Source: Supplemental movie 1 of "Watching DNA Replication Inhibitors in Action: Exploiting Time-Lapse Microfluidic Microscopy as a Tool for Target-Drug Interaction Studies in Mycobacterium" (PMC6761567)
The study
The authors grow fluorescent reporter strains of Mycobacterium smegmatis in microfluidic chambers, add then wash out drugs that affect DNA replication, and follow single cells.

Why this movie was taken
It covers novobiocin, which binds the GyrB subunit of DNA gyrase. Top panel: Alpha-EYFP (green, catalytic subunit of DNA polymerase III) with DnaN-mCherry (labelled magenta, beta sliding clamp); both mark replisomes. Bottom panel: DnaN-mCherry (magenta) with ParB-mNeon (green, bound near the replication origin, oriC). In the merge, overlapping signals can look red, orange or yellow. The blue background is probably the DIC image (not stated). Drug-free medium until 300 min, novobiocin at 10x IC50 from 300 to 600 min (+Novo), then washout. One image every 10 min; clock in minutes; 37°C; scale bars 5 µm.

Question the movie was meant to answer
What happens to replisomes, origins and cell growth before, during and after novobiocin exposure?

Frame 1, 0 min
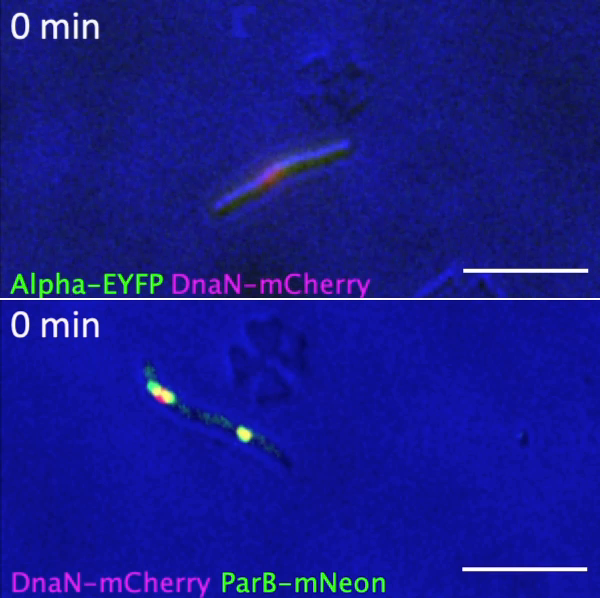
Each *M. smegmatis* rod copies a circular chromosome from a single oriC. DNA polymerase III (Alpha-EYFP) is held on DNA by the DnaN clamp, so a DnaN-mCherry focus marks where replisomes are at work. ParB-mNeon gathers at parS sites beside oriC, so its foci count and place the origins, which separate soon after being copied. As the forks advance they overwind the DNA ahead, and gyrase removes that strain using ATP bound by GyrB. Novobiocin competes for this ATP site, so the experiment asks whether forks, origins and growth stall when supercoils cannot be relieved, and whether they recover after washout.

No drug is present yet. The Alpha/DnaN cell, about 6 µm long, has one DnaN focus near midcell, consistent with one replicating chromosome whose two forks lie too close to resolve. Its Alpha signal is weak and mostly diffuse, so polymerase at that site is not clearly visible. The ParB/DnaN cell, about 7 µm long, is further along: two close ParB foci flank DnaN near one pole, probably newly copied origins separating, while a third overlaps DnaN in the other half. It probably holds two chromosomes, both replicating before division, as *M. smegmatis* is known to do.

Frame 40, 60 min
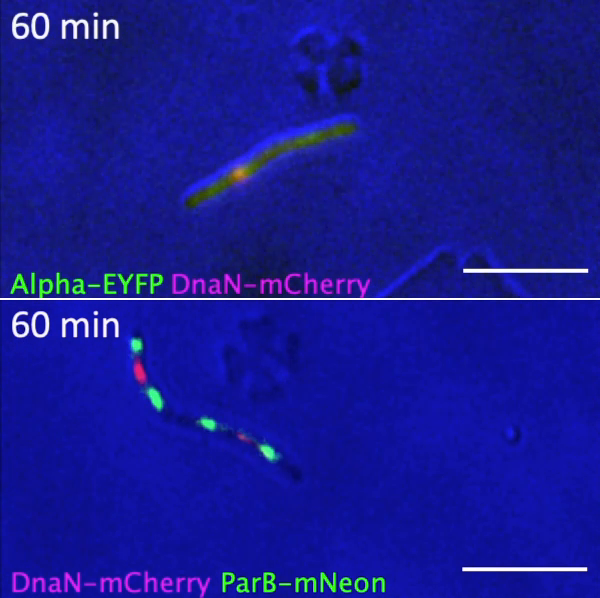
Without drug, both cells replicate and elongate, giving the baseline for gyrase inhibition. The ParB/DnaN cell has separated its origins: the two close foci are now about 2.3 µm apart, and the single focus in the other half became two by 20 min and now spans about 2.7 µm. DnaN lies between the partners of each pair, which fits ParA/ParB-driven movement of new origins away from forks still copying the rest of each chromosome. This supports the earlier reading of two replicating chromosomes. The cell has grown to roughly 9.5 µm.

In the Alpha/DnaN cell, polymerase now visibly overlaps the clamp, so its faintness at 0 min was probably poor focus. The replisome resolved into two adjacent foci at 40 min, then one at 50 min, perhaps sister forks parting and rejoining. By 60 min the midcell focus is gone and another lies about a third of the way from one pole. Probably one round ended and another began on a daughter chromosome, though a long jump between images cannot be excluded.

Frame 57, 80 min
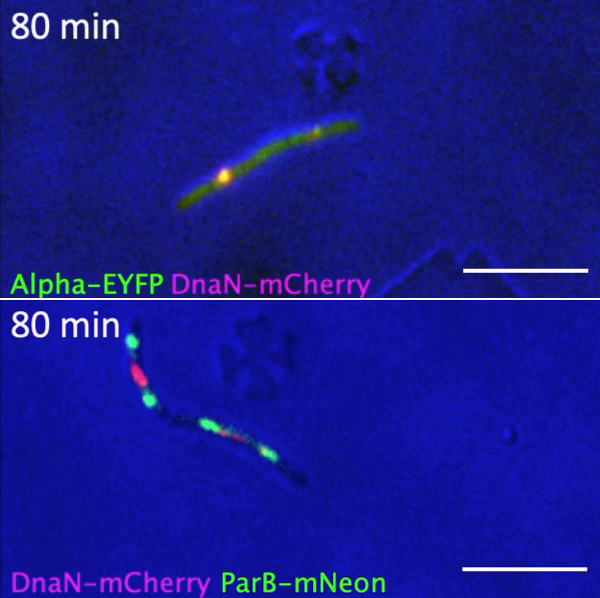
The Alpha/DnaN cell is now probably replicating both daughter chromosomes. The replisome nearer one pole has strengthened, with polymerase and clamp overlapping in a compact, bright focus by 80 min, while a fainter focus carrying both signals has become clear about a quarter of the way from the other pole. This strengthens the earlier reading that one round ended and new ones began on the daughters, rather than one replisome jumping. The unequal brightness may mean the second initiation was later, although focus could contribute. The cell has lengthened from about 7.2 to 7.8 µm, so growth continues alongside replication.

In the ParB/DnaN cell, four origins remain, with pair spacings nearly unchanged, so rapid origin separation has probably given way to holding them apart. DnaN overlaps one inner origin at 70 min but lies between the pair again at 80 min, so replisomes seem to shift locally; one overlapping image is not evidence of re-initiation.

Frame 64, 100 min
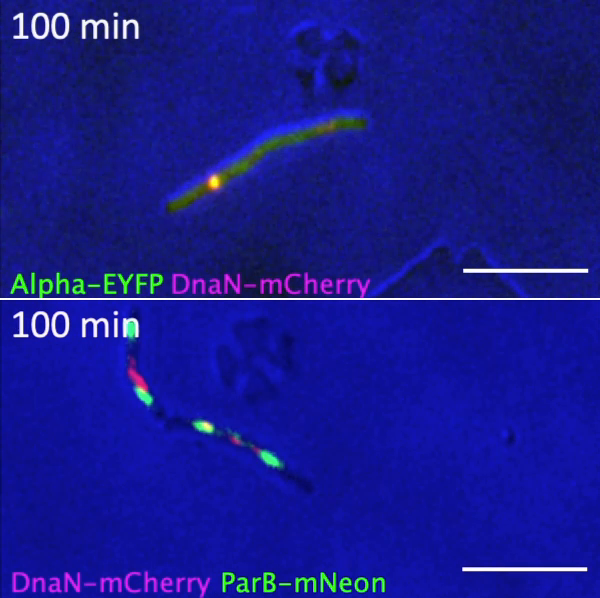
The Alpha/DnaN cell keeps replicating at two sites as it elongates from about 7.8 to 8.5 µm, and the sites move apart from about 4 to 5 µm. Mycobacteria are known to add wall near their poles, so stretching of the midcell wall would not explain this; probably the daughter chromosomes are being moved outward as the poles advance. The stronger replisome still carries overlapping polymerase and clamp about 2 µm from its pole. The other stays faint and more spread out, so its activity is less certain.

In the ParB/DnaN cell, origin partners spread further, from roughly 2.4 to 2.7 µm and 2.6 to 3.0 µm, so the earlier idea that they were simply being held apart was premature; separation continues slowly. DnaN in one half now abuts the inner origin. In the other it has broken into weak foci between the origins, possibly parted forks or clamps left behind them, and some overlaps the inner origin. That could be an early re-initiation, but only persistence would show it.

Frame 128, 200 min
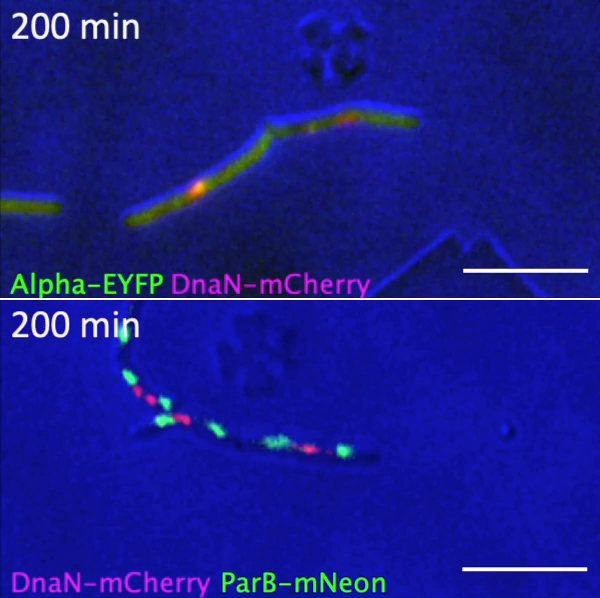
Still without drug, the ParB/DnaN cell completes a replication round, starts another and divides. DnaN foci are lost by 130 min while ParB stays sharp, so forks probably terminated and clamps were unloaded. By 150 min DnaN is back at the origins, and ParB there is doubling with DnaN between the new partners. The overlap at 100 min was therefore probably not lasting re-initiation. By 180 min the new poles have slipped past each other at midcell, showing that the daughters separated after this new round began. At 200 min the fully visible daughter, about 10 µm long, has four origins in two pairs 2–3 µm apart.

The Alpha/DnaN cell lengthens to about 13 µm and kinks sharply at midcell, probably as its daughters snap apart. Replisomes now sit near the middle of each half because the poles outgrow them. The stronger one resolves into two foci by 180 min, probably sister forks, then merges again.

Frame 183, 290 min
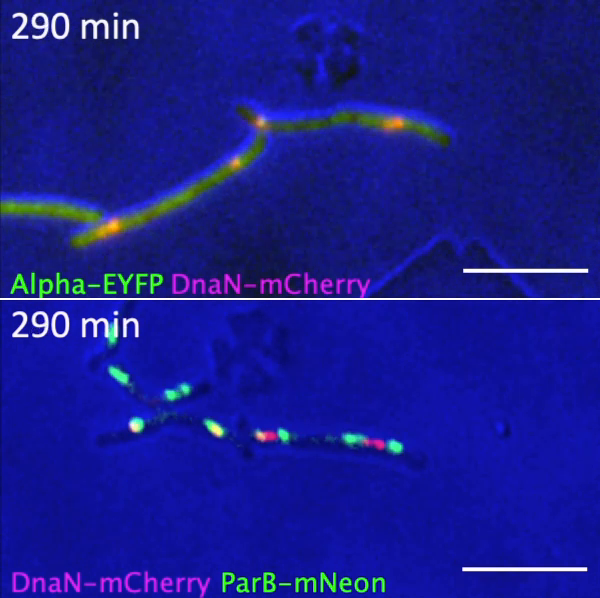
Both lineages finish a second drug-free round, so novobiocin will meet cells with newly started forks. In the ParB/DnaN strain, the fully visible daughter loses its DnaN foci by 260 min while four ParB foci persist, again consistent with termination and clamp unloading. By 290 min DnaN is back at all four origin regions. The two in one half already show split ParB, with the outermost partners about 1.7 µm apart; in the other half DnaN still overlaps ParB, so initiation is probably staggered. New poles protrude at midcell as this daughter divides. Its sister lags, keeping DnaN until 270 min.

In the Alpha/DnaN strain the poles slip past each other at the kink, confirming division, and each daughter grows to nearly 9 µm. Each replaces its central replisome with two sites carrying polymerase and clamp, one toward each pole: one daughter by 230 min, its sister from about 260 min. The daughter with the fainter replisome switched first, weakening the earlier idea that its round had started later.

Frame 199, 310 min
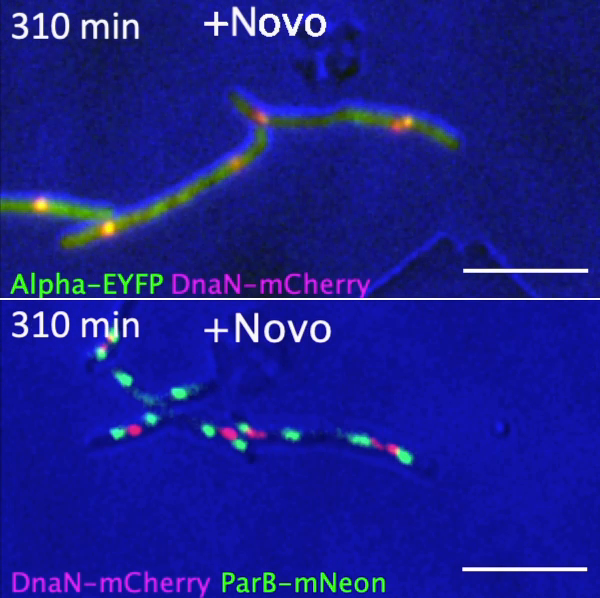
Novobiocin is now present, but 10 min after the switch the cells still hold assembled replisomes and moving origins. In the ParB/DnaN strain, the two lagging origins initiated just before or as drug arrived: ParB begins splitting by 300 min, and by 310 min each pair is about 1.4 µm apart with DnaN between. This supports staggered initiation. The sister half's outermost pair widens from 1.7 to about 1.9 µm. Origin partitioning therefore does not stop at once, perhaps because the drug is still entering, or because ParA/ParB can move already copied origins while forks slow.

In the Alpha/DnaN strain, one replisome resolves into two foci by 300 min; at 310 min they are closer, one carrying more polymerase and the other mainly clamp. The focus at the kink also looks richer in clamp, but focus could explain this, so polymerase loss is unproven. A neighbour gains a bright replisome at 300 min. Poles advanced slightly over 20 min, too little to judge the drug's effect on growth.

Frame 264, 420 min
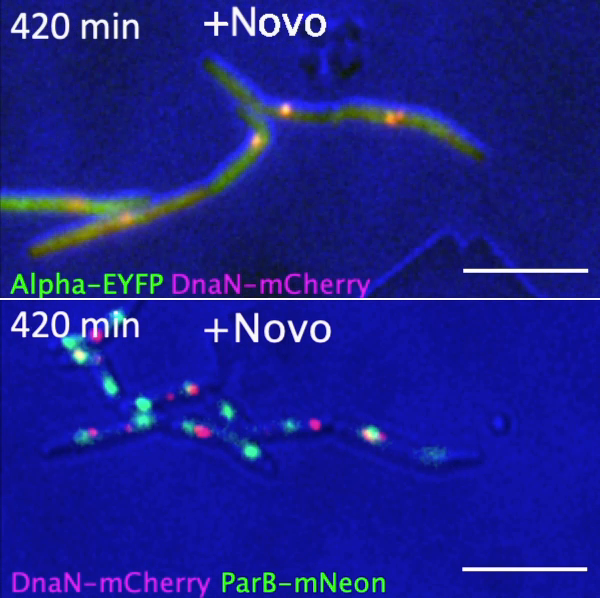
Novobiocin does not at once stop cells from starting replication or moving origins apart. In the ParB/DnaN strain, one origin of the sister lineage still lacks DnaN at 310 min, gains it at 320 min, and by 330 min is two ParB foci about 1.4 µm apart with DnaN between them. Drug may still be entering, or residual gyrase activity may be enough. Pairs that started earlier have spread from about 1.4–1.9 to 2.4–2.7 µm, a spacing drug-free cells reached sooner, so movement is probably slowed rather than blocked. DnaN persists some 130 min after initiation, whereas the drug-free round lost it after about 110 min. That hints at slowed forks, although normal variation could explain it. DnaN now touches one origin in several pairs, but drug-free cells showed this too. The two new daughters slide past each other, with four origins each.

In the Alpha/DnaN strain, polymerase again overlaps the clamp near the kink by 380 min, weakening the idea of polymerase loss. One daughter lengthens from about 9.5 to 12 µm. Its sister's halves now differ in cytoplasmic signal, so a septum has probably closed between them. Gyrase inhibition therefore has not stopped wall synthesis.

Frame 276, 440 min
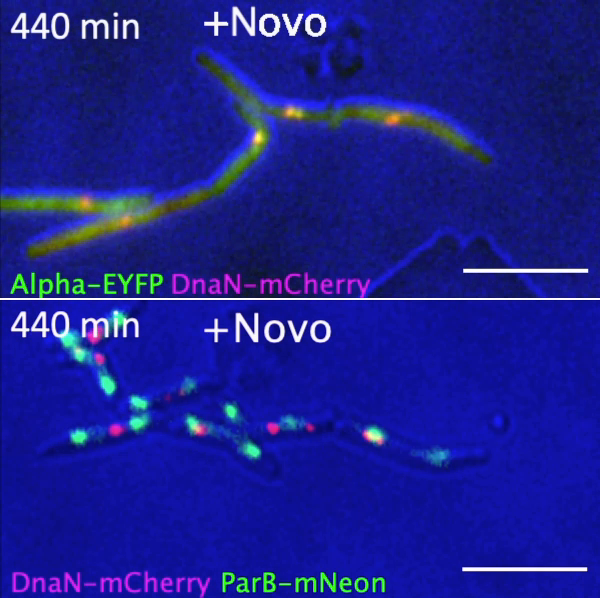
Replisomes are still assembled and mobile after 140 min of novobiocin, so gyrase inhibition has not dissolved them. In the Alpha/DnaN strain, one replisome resolves into two foci about 0.8 µm apart at 430 min and they rejoin by 440 min, while its neighbour nearer the kink becomes a doublet. Drug-free cells did this too, so sister forks probably still part and meet. Polymerase overlaps the clamp strongly at the kink, further weakening the idea of its loss. New poles begin to protrude at the constriction in the long daughter, and outer poles advance about 0.3 µm, so division and growth continue.

In the ParB/DnaN strain, origin spacings barely change. One cell's DnaN returns from its outer origin to midway between partners, so that contact was not lasting re-initiation. Another keeps DnaN on its inner origin, but without split ParB, initiation is unproven. DnaN has dimmed in one half yet persists elsewhere some 140–150 min after initiation, strengthening the hint of slowed forks.

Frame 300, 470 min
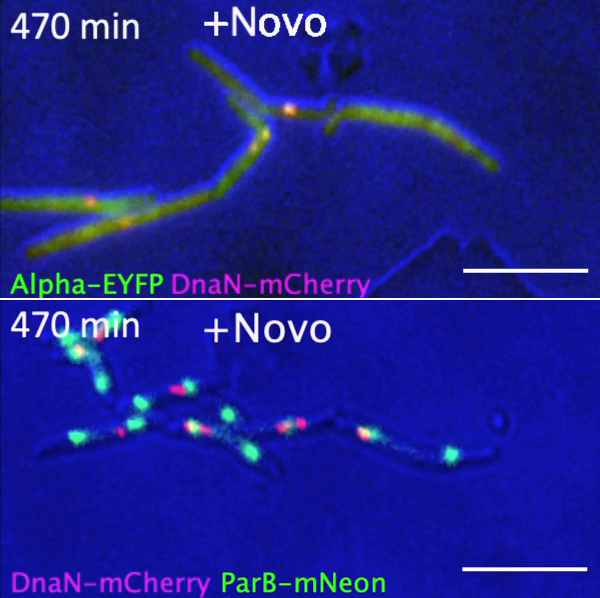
Replisome behaviour is diverging between cells after 170 min of novobiocin. In the Alpha/DnaN strain, the half beyond the constriction loses its polymerase and clamp focus together by 450 min, and it stays absent through 470 min. Either that round has finished or the replisome has disassembled; the loss alone cannot show which. The neighbouring doublet merges, while the replisome at the kink stays split from 460 min, so assembled forks still rearrange. New poles protrude further at the constriction and outer poles advance about 0.4 µm, showing continued division and growth.

In the ParB/DnaN strain, one half that had faint DnaN regains a bright focus beside its outer origin by 450 min and keeps it. DnaN also stays at another cell's inner origin. Both could be new initiations, but neither ParB focus has clearly split, so older forks lying near the origins remain possible. One pair widens from about 2.7 to 3.4 µm, so origin movement continues; another barely changes as its DnaN fades.

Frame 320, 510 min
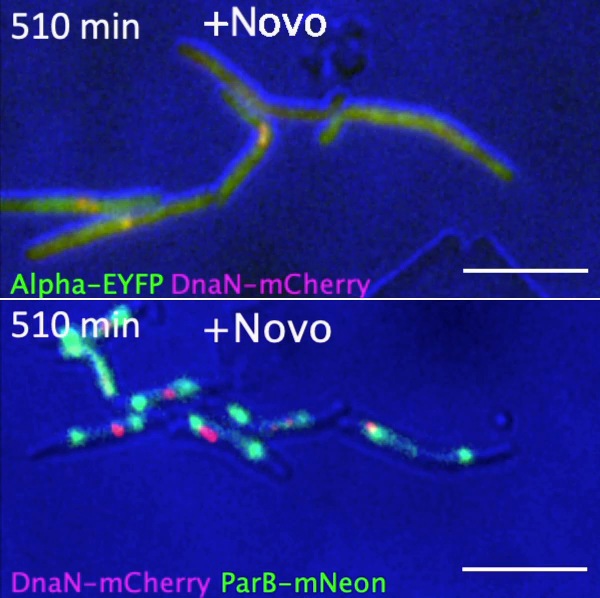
After 200 min of novobiocin, replisomes are being lost without prompt replacement, while wall growth continues. In the Alpha/DnaN strain, the merged doublet stays bright through 490 min, then loses polymerase and clamp together by 500 min. The half beyond the constriction has lacked a focus for about 60 min, whereas ParB/DnaN cells regained DnaN within about 20–30 min without drug. Initiation is probably delayed there, though whether the earlier rounds finished or their forks disassembled remains unclear. The kink replisome rejoins into one focus, new poles lengthen, and outer poles advance about 0.5–0.8 µm.

In the ParB/DnaN strain, one inner origin's ParB spreads from a compact focus into a streak by 480 min and stays elongated, with DnaN at its poleward end. The partner remains mostly compact. Copied origins may be failing to separate, or altered supercoiling may loosen ParB clustering. Elsewhere DnaN shifts back between origin partners, weakening the case for re-initiation in those cells.

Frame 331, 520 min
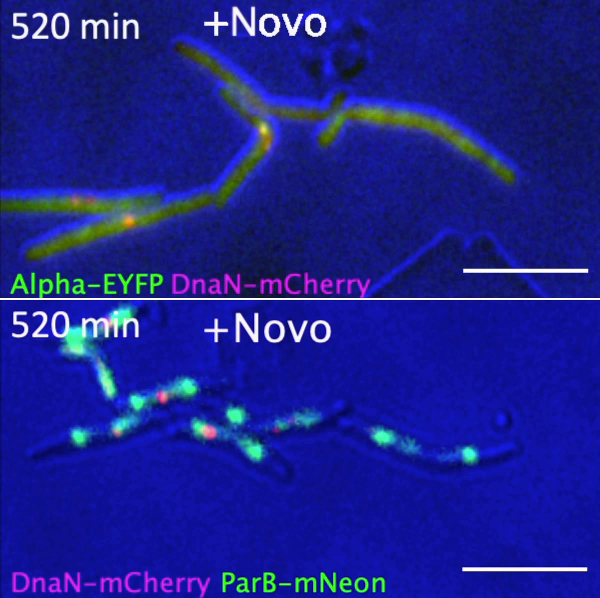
Replisome signal weakens in several cells after 220 min of novobiocin, while origin structure keeps changing. In the ParB/DnaN cell with the streaked inner origin, DnaN falls to a trace as the streak resolves into a bright ParB focus and a fainter patch about 1.2 µm farther along the cell, toward its partner origin. That slightly favours copied origins separating unequally over general loosening of ParB, though the patch is diffuse and the clamp that should accompany new forks is nearly gone. Forks may have stalled and shed clamps, or drifted out of focus; one image cannot decide. DnaN also dims in a sister-lineage cell but persists in two others, so loss is not synchronous.

In the Alpha/DnaN strain, the kink replisome now shows stronger polymerase beside a clamp-rich part, and a neighbouring cell's focus becomes two faint ones, so surviving replisomes still rearrange. The long daughter's two halves remain without foci, extending the gap before any new initiation. Outer poles advance only about 0.1–0.2 µm.

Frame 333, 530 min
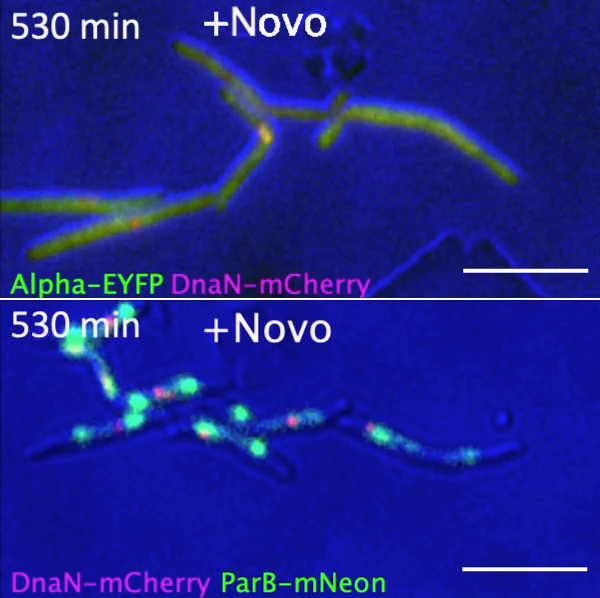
Clamps remain on or return to DNA in several cells after 230 min of novobiocin, so the earlier suggestion of stalled forks shedding clamps weakens. In the ParB/DnaN cell with the streaked inner origin, DnaN reappears at the origin's poleward edge, and its sister half gathers two faint traces into one clear focus; the dimness at 520 min was probably transient or focal. The streaked cell's outer ParB focus, by contrast, spreads into a dim patch, while a lower neighbour's inner ParB tightens into a compact focus, with DnaN lagging between its partners. Because ParB changes in opposite ways, it may be rearranging around origins, although cells tilting through focus could mimic this. A second compact origin has not formed in the streaked cell, so unequal separation remains unproven.

In the Alpha/DnaN strain, the kink replisome keeps both polymerase and clamp and draws into a single focus, while two neighbouring cells' replisomes fade. The long daughter's halves still lack foci, one for about 80 min. Poles advance no more than about 0.2 µm.

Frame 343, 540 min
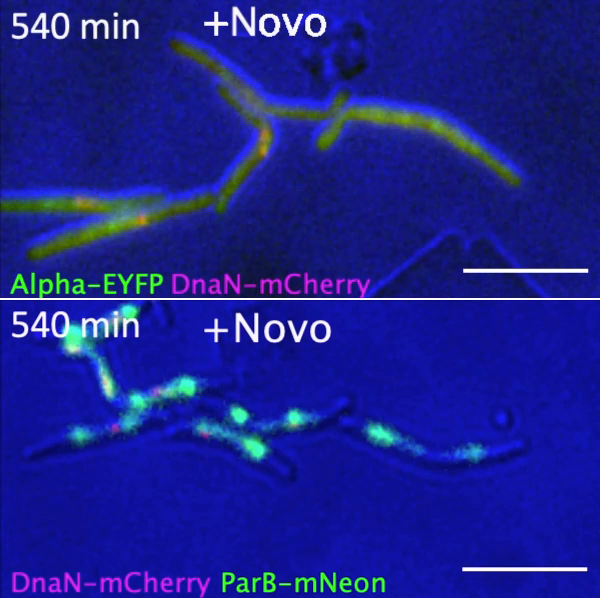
ParB clusters keep loosening and tightening within 10 min at 240 min of novobiocin, so the changes at 530 min were not lasting. In the streaked cell, the outer origin's dim patch gathers again, while DnaN vanishes from the inner origin's edge without a second compact ParB focus forming; re-initiation there remains unsupported. In its sister half, diffuse ParB condenses into a bright focus where DnaN had gathered, leaving only a clamp trace. Two neighbours do the opposite, their inner ParB foci spreading. Altered supercoiling could make ParB–DNA clustering unstable, but movement through focus could also produce these reversals.

In the Alpha/DnaN strain, the kink replisome stretches into two adjacent parts about 0.6 µm apart, and the two neighbouring replisomes brighten again, so their fading was not lasting disassembly. One half of the long daughter shows a faint bright patch, too weak to call a new replisome. Poles advance only about 0.1–0.2 µm.

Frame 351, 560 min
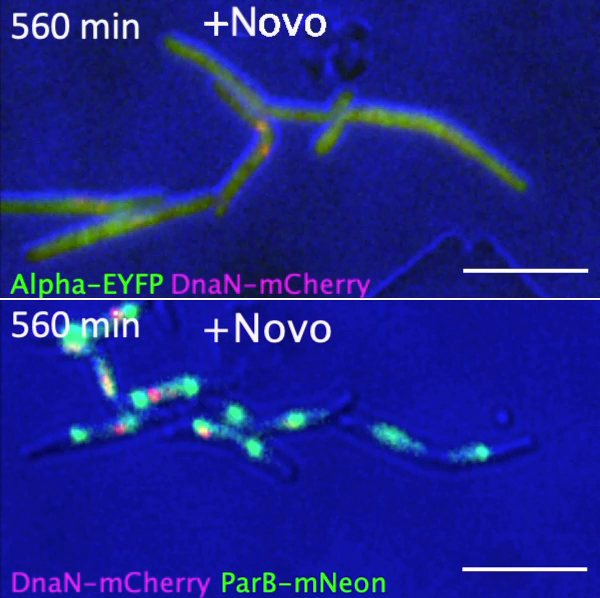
After 260 min of novobiocin, forks are neither lost nor uniformly frozen: several cells keep or concentrate clamps on DNA. In the ParB/DnaN strain, one upper cell's weak clamp signal becomes a compact, bright DnaN focus between its origin partners by 550 min and stays there. A neighbour's spread ParB tightens into a focus with DnaN against it, and another cell's DnaN brightens beside its inner origin by 560 min. Sister replisomes may have come together, or clamps may be building up at slowed forks; re-initiation is possible, but no origin clearly splits. In the streaked cell, the outer ParB stays compact while the inner one spreads again without DnaN, further weakening the re-initiation reading.

In the Alpha/DnaN strain, the kink replisome separates into two foci about 1 µm apart, while a neighbour's focus fades after 550 min. The long daughter's faint patch vanishes, so its halves have now lacked replisomes for about 110 and 60 min. Outer poles advance about 0.3–0.4 µm, so growth continues.

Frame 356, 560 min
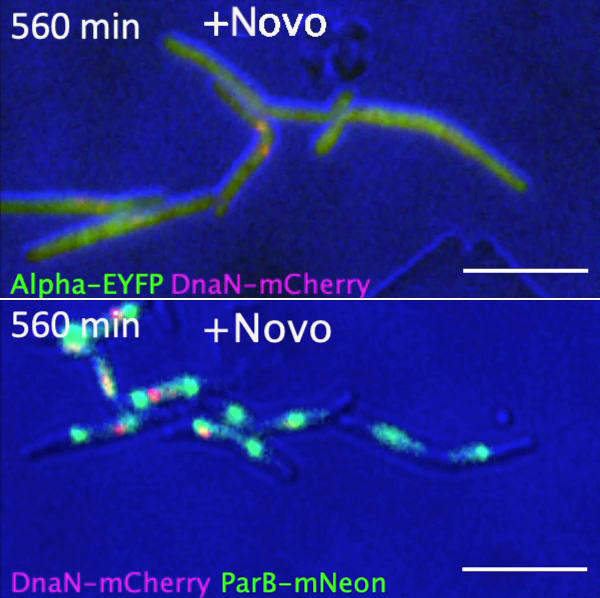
The clock still reads 560 min, so no new time has passed and the cells show no further response to novobiocin. The split replisome at the kink, the DnaN foci beside or between origins, and the spread inner ParB cluster without DnaN all belong to the same 10 min sample. Their persistence here is therefore not evidence that forks have stalled or that origins have stopped moving.

One detail refines the last note: in the upper ParB/DnaN cell, the bright clamp focus lies unevenly between the origin partners, about 0.6 µm from one and 1.5 µm from the other. Older forks held near that origin or a recent re-initiation could both produce this, and with no split ParB beside it, neither is favoured.

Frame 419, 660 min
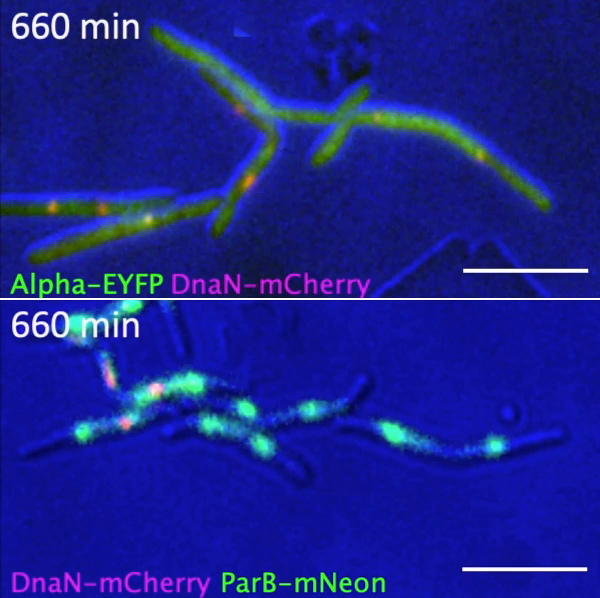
About 50 min after novobiocin washout, the Alpha/DnaN strain reassembles replisomes, which fits gyrase regaining activity. The long daughter's half beyond the constriction, without a clear focus for about 200 min, gains one by 650 min and a fainter second by 660 min. Two sites suggest two chromosomes initiating, so its earlier round probably finished rather than collapsed, and the drug delayed re-initiation. Its sister half still lacks a focus. The kink cell's close pair persists to 600 min, then gives way to replisomes about 3.6 µm apart, probably on separate daughter chromosomes. A neighbour gains a compact polymerase-rich focus, and another shows two.

The ParB/DnaN strain lags: DnaN persists in some cells, fades from one inner origin by 660 min, and stays absent from the streaked cell, whose inner ParB recondenses. No origin has clearly split, so recovery of initiation is unproven there. Outer poles advance about 0.7–1.2 µm over the 100 min, so elongation spans the washout.

